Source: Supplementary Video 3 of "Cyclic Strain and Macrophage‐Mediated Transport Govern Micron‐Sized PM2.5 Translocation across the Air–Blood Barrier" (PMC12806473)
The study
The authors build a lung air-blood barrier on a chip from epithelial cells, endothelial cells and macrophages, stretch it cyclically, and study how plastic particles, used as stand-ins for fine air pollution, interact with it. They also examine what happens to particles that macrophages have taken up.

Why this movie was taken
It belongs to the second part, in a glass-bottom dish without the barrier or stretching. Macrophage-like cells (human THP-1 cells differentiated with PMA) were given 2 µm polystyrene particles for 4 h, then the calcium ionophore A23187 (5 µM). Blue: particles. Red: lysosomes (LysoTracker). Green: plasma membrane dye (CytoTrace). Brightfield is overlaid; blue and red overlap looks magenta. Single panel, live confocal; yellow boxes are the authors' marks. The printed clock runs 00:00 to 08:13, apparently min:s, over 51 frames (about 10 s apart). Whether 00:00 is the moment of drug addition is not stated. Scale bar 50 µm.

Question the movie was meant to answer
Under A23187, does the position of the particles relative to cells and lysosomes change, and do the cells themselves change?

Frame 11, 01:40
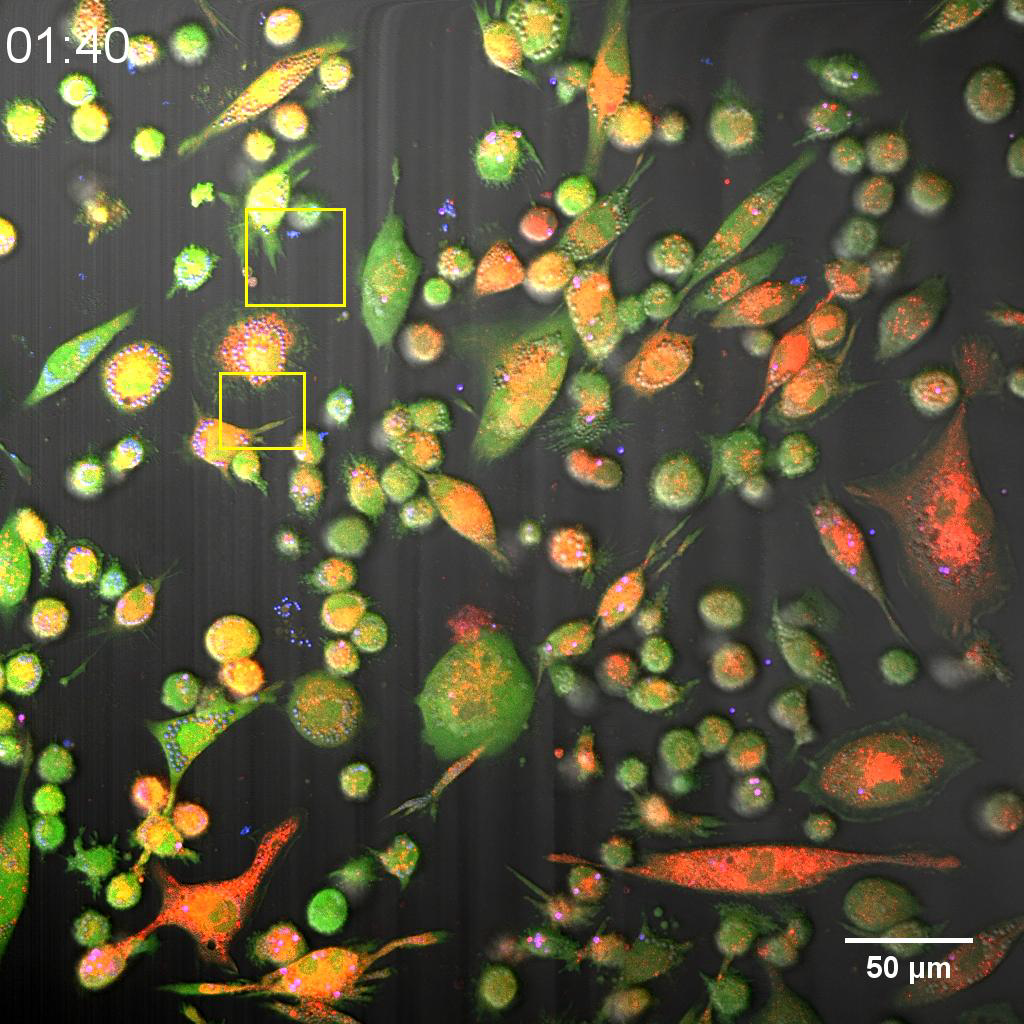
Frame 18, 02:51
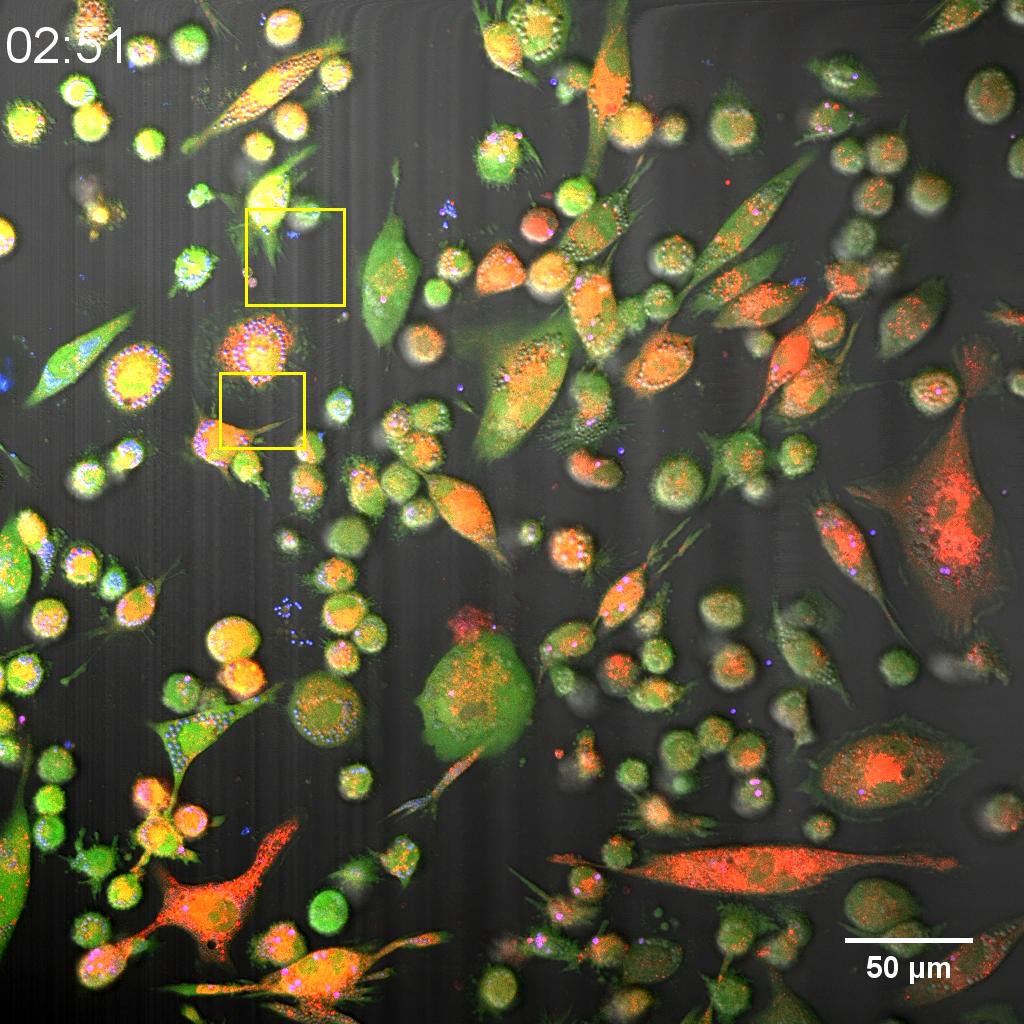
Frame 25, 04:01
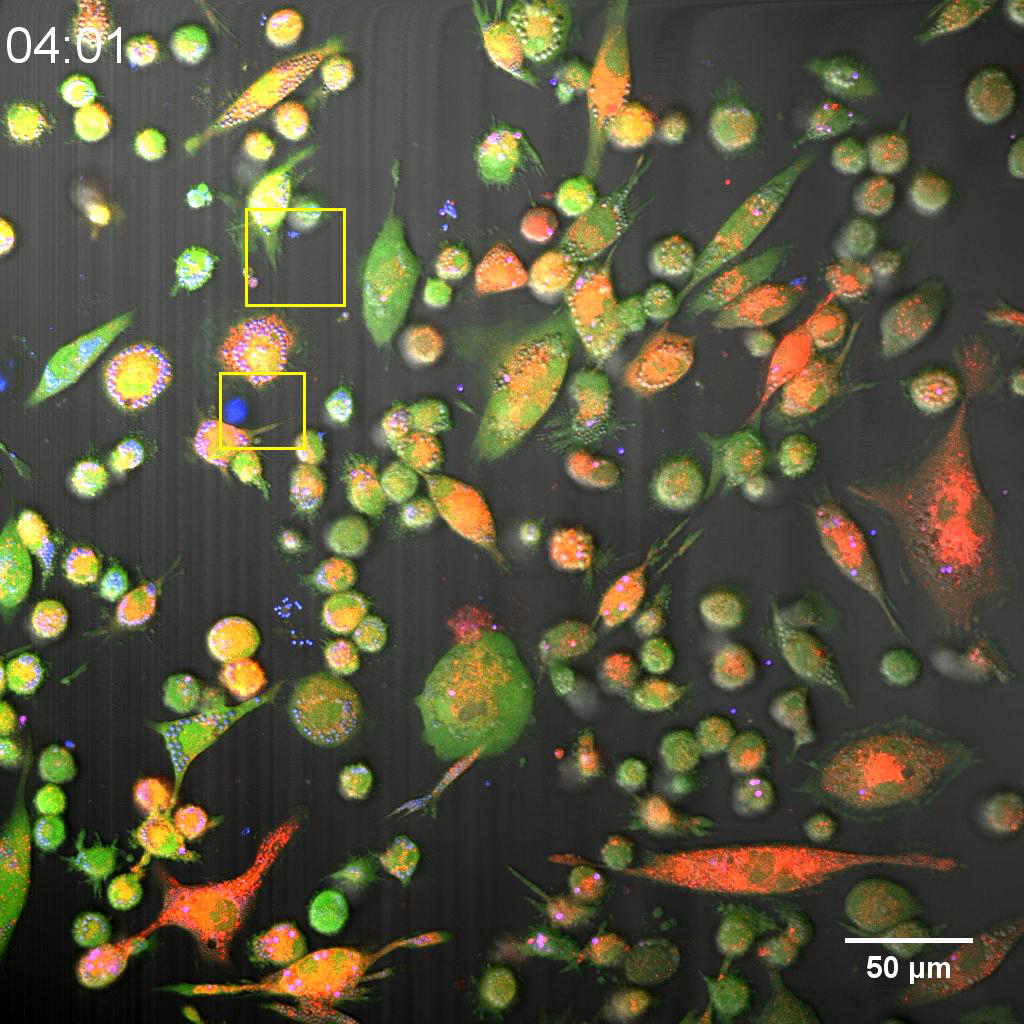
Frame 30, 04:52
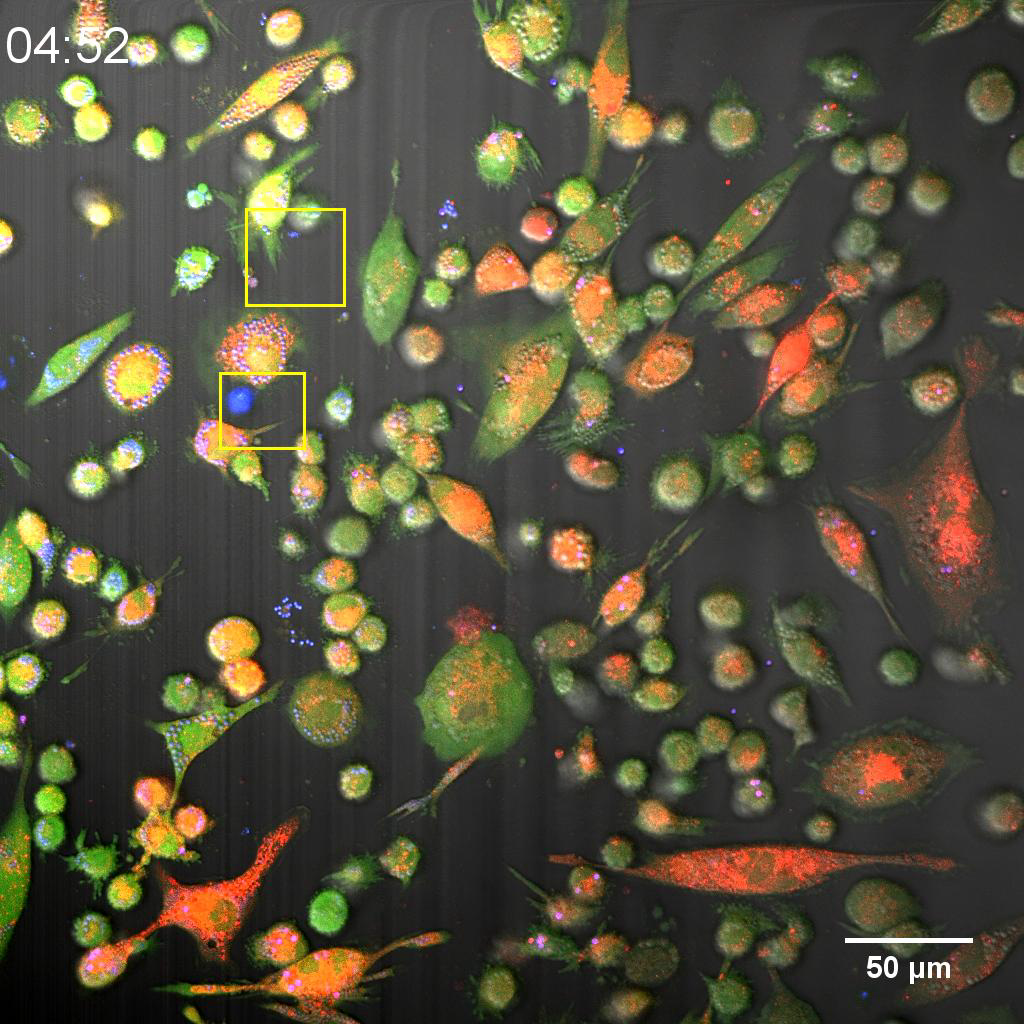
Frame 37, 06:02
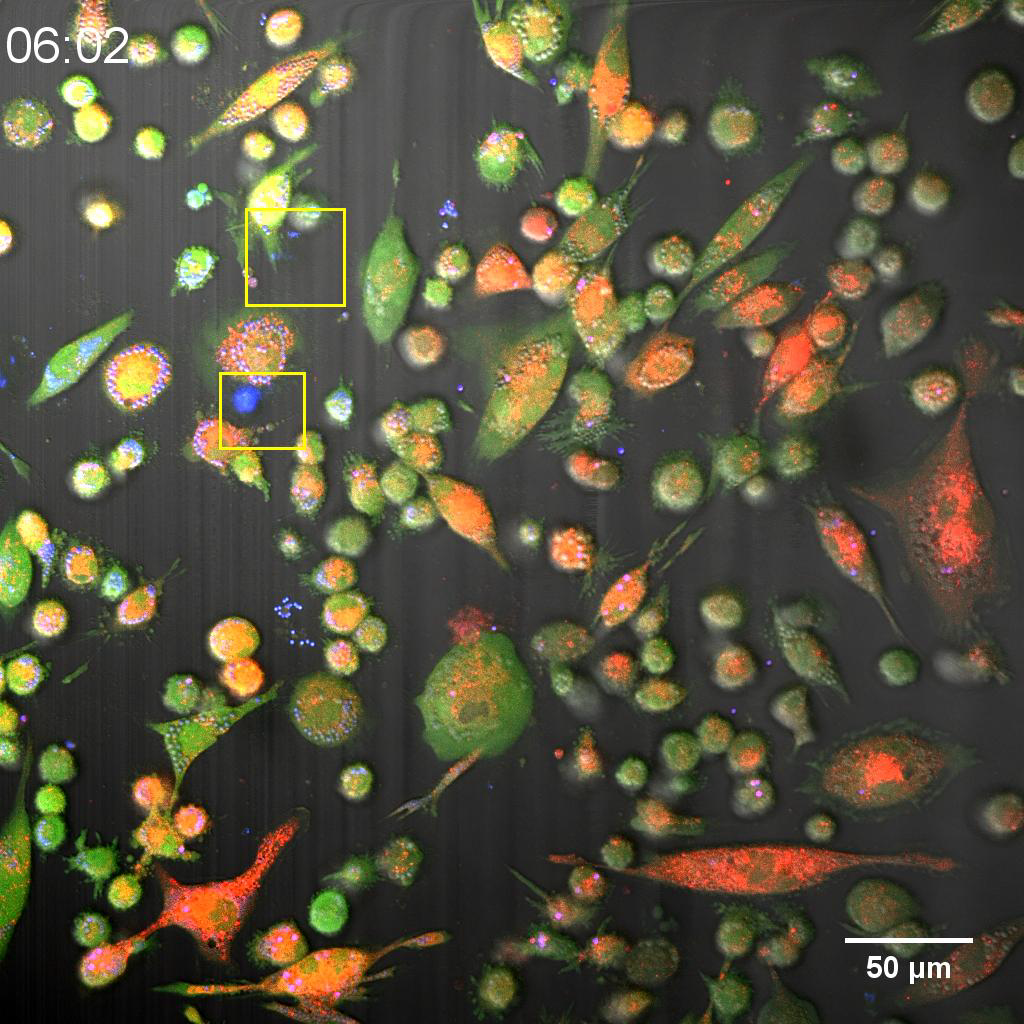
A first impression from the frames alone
Macrophages fail one at a time, with onsets spread over minutes although all share one bath. Seen: individual cells lose spikes, diffuse LysoTracker and membrane-dye signal over about a minute or less. Onsets range from about 01:40 to after 07:00, and neighbours often look unchanged. No front crosses the field. Known: an ionophore acts on every cell, but calcium buffering, pump capacity and membrane repair differ between cells. Inference: each cell may cross a failure threshold after its own delay. PMA-differentiated THP-1 cells vary in adhesion and maturity, which could set that delay.

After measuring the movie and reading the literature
Ionophore-treated macrophages swell and fail one by one
In one dish of bead-loaded macrophages given a calcium ionophore, 17 of 150 outlined objects, scored by eye, rounded, swelled or turned pale at different moments of an eight-minute movie while neighbours looked unchanged; whether the ionophore caused it is untested.

What cannot be shown comes first. There is no vehicle or unlit movie, no membrane-integrity dye, no calcium signal and no stated drug time, so cause and mechanism are untested. The scoring was by eye and unblinded.

What is seen: in 17 of 150 segmented objects a cell changes on its own, rounding, widening, paling or moving beads to its rim, while neighbours look unchanged. The whole field fades by about half, so I compared 11 of the 17 with their surroundings: 9 of 11 lose clearly more green (0.47-0.62 against 0.78-0.93), and 2 of 11 do not. The windows were chosen around each drop, and no intact cells were run the same way. An automatic step search gave 13 falls against 7 rises; only 8 falls are in my list. Asynchronous failure is therefore visible, but the number is soft.

Onsets run from 111 to 443 s: 1, 1, 9 and 6 per quarter. Early focus change could hide early failures. Eye-scored onsets show no spatial order, with little power; an unreliable blue-signal detector did correlate with horizontal position in both movies, so a gradient is not excluded. The first reader's range holds. Dye loss took roughly one to two and a half minutes by my windows rather than a minute or less, and red puncta may outlast diffuse signal.

At 10 µM, 23 of 135 objects change similarly by eye, again asynchronously. The fraction is not significantly higher (p=0.18), and green does not fall in all traced cells; in two it rises. So swelling repeats, dye loss only partly. Both results weaken the case for the ionophore as cause.

Lytic swelling is my best reading (0.75). Ionophore-driven swelling and blebbing are described, and the nearest opened study, PMC6294780, aligns each pyroptotic macrophage to its own rupture and reports swelling and LysoTracker loss. What is left as new is the setting and the late-weighted onsets. A cell-specific threshold is possible (0.25), but area, position and a crude bead proxy predict nothing and initial red only weakly. Light damage, prior bead toxicity or a drug lag would look alike.

The paper's Figure 5C and text report apoptosis and necrosis beside exocytosis; the video captions name only particle release. I found no death fraction or timing under ionophore. Lysis might contribute to its bulk supernatant signal, but I did not count beads leaving failing cells. If the movie began with the baseline in Methods, 3 of 17 onsets would precede the drug. Decisive tests: an equally lit vehicle movie, propidium iodide, a calcium reporter and a recorded drug time.

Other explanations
1. Bleaching, focus, display saturation: field fade and early focus change are real and may shift or hide onsets. Against as sole cause: 9 of 11 measured fall to 0.47-0.62 while surroundings keep 0.78-0.93, with shape change. 0.1.
2. Bead toxicity or already dying cells: the paper reports viability below 90% after 4 h of beads without ionophore. Against: 17 changes within 8 min; but the bead proxy (p=0.13) is crude and cannot exclude it. 0.15 as main cause.
3. Phototoxicity: more initial red in failing cells (p=0.03 uncorrected) and late weighting fit accumulated light; no control. 0.15.
4. Drug gradient: none in the eye-scored onsets of either movie. Against that, automatic blue steps correlate with x: rho 0.80, p=0.002, 12 cells in Video 3; rho 0.33, p=0.02, 49 in Video 4. That detector does not separate up from down steps, so I do not trust it, but a gradient is not excluded. 0.1.
5. Inflammasome pyroptosis after bead damage to lysosomes: same morphology, no marker. 0.1, may overlap.
6. Apoptosis, the paper's label: fast swelling fits poorly; no marker. 0.1.

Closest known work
Nearest: PMC6294780 (opened, passages): single-cell imaging of mouse macrophage pyroptosis. Same: macrophages, swelling, LysoTracker decline 6-9 min before rupture; each cell is aligned to its own first Sytox/PI signal, from which I infer unsynchronised onset. Differs: toxin-triggered inflammasome, integrity dye, mouse cells. Left as new: only the setting (A23187, bead-loaded THP-1) and the late-weighted onset list of 17 cells.
PMC6562394 (opened, passages): ionomycin makes TMEM16F current nonselective; swelling and blebbing explain death. Differs: no onset distribution; the ionophore work is in Jurkat and HEK cells.
PMC5423591 (opened, passages): neutrophils under ionomycin in time-lapse, pores and PI entry. Differs: neutrophils, hours.
PMC5487341 (opened, passages): A23187 lowers calcein signal through cobalt in cardiomyocytes, a warning that dye loss need not be a cell event.
PMC7914786 (opened, passages): THP-1/U937 resistance to pore toxins, calcium-dependent repair; population fractions.
PMC13345548 (opened, passages): calcium-calpain-ALIX in pyroptosis including THP-1; nigericin.

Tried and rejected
Step search against the population median: picked the f18 shift on the left side; against local neighbours: 13 down vs 7 up, not a clean separation. Brightfield decorrelation: mostly early change and box pixels, though among its top hits are 101, 40, 47, 139, 5, 146, 24 and 111 (the last peaking at f13, well before its scored onset). Cell 17 was measured at a wrong position in a check, so it rests on shape alone. Blue as a leak reporter: rises in some Video 4 cells (58, 130), but up-steps 49 vs down-steps 35, and 12 vs 10 in Video 3: rejected, kept as a lead. Rising mean blue as drug uptake: in Video 3 the background rises in all channels; cell-minus-background blue does not rise.

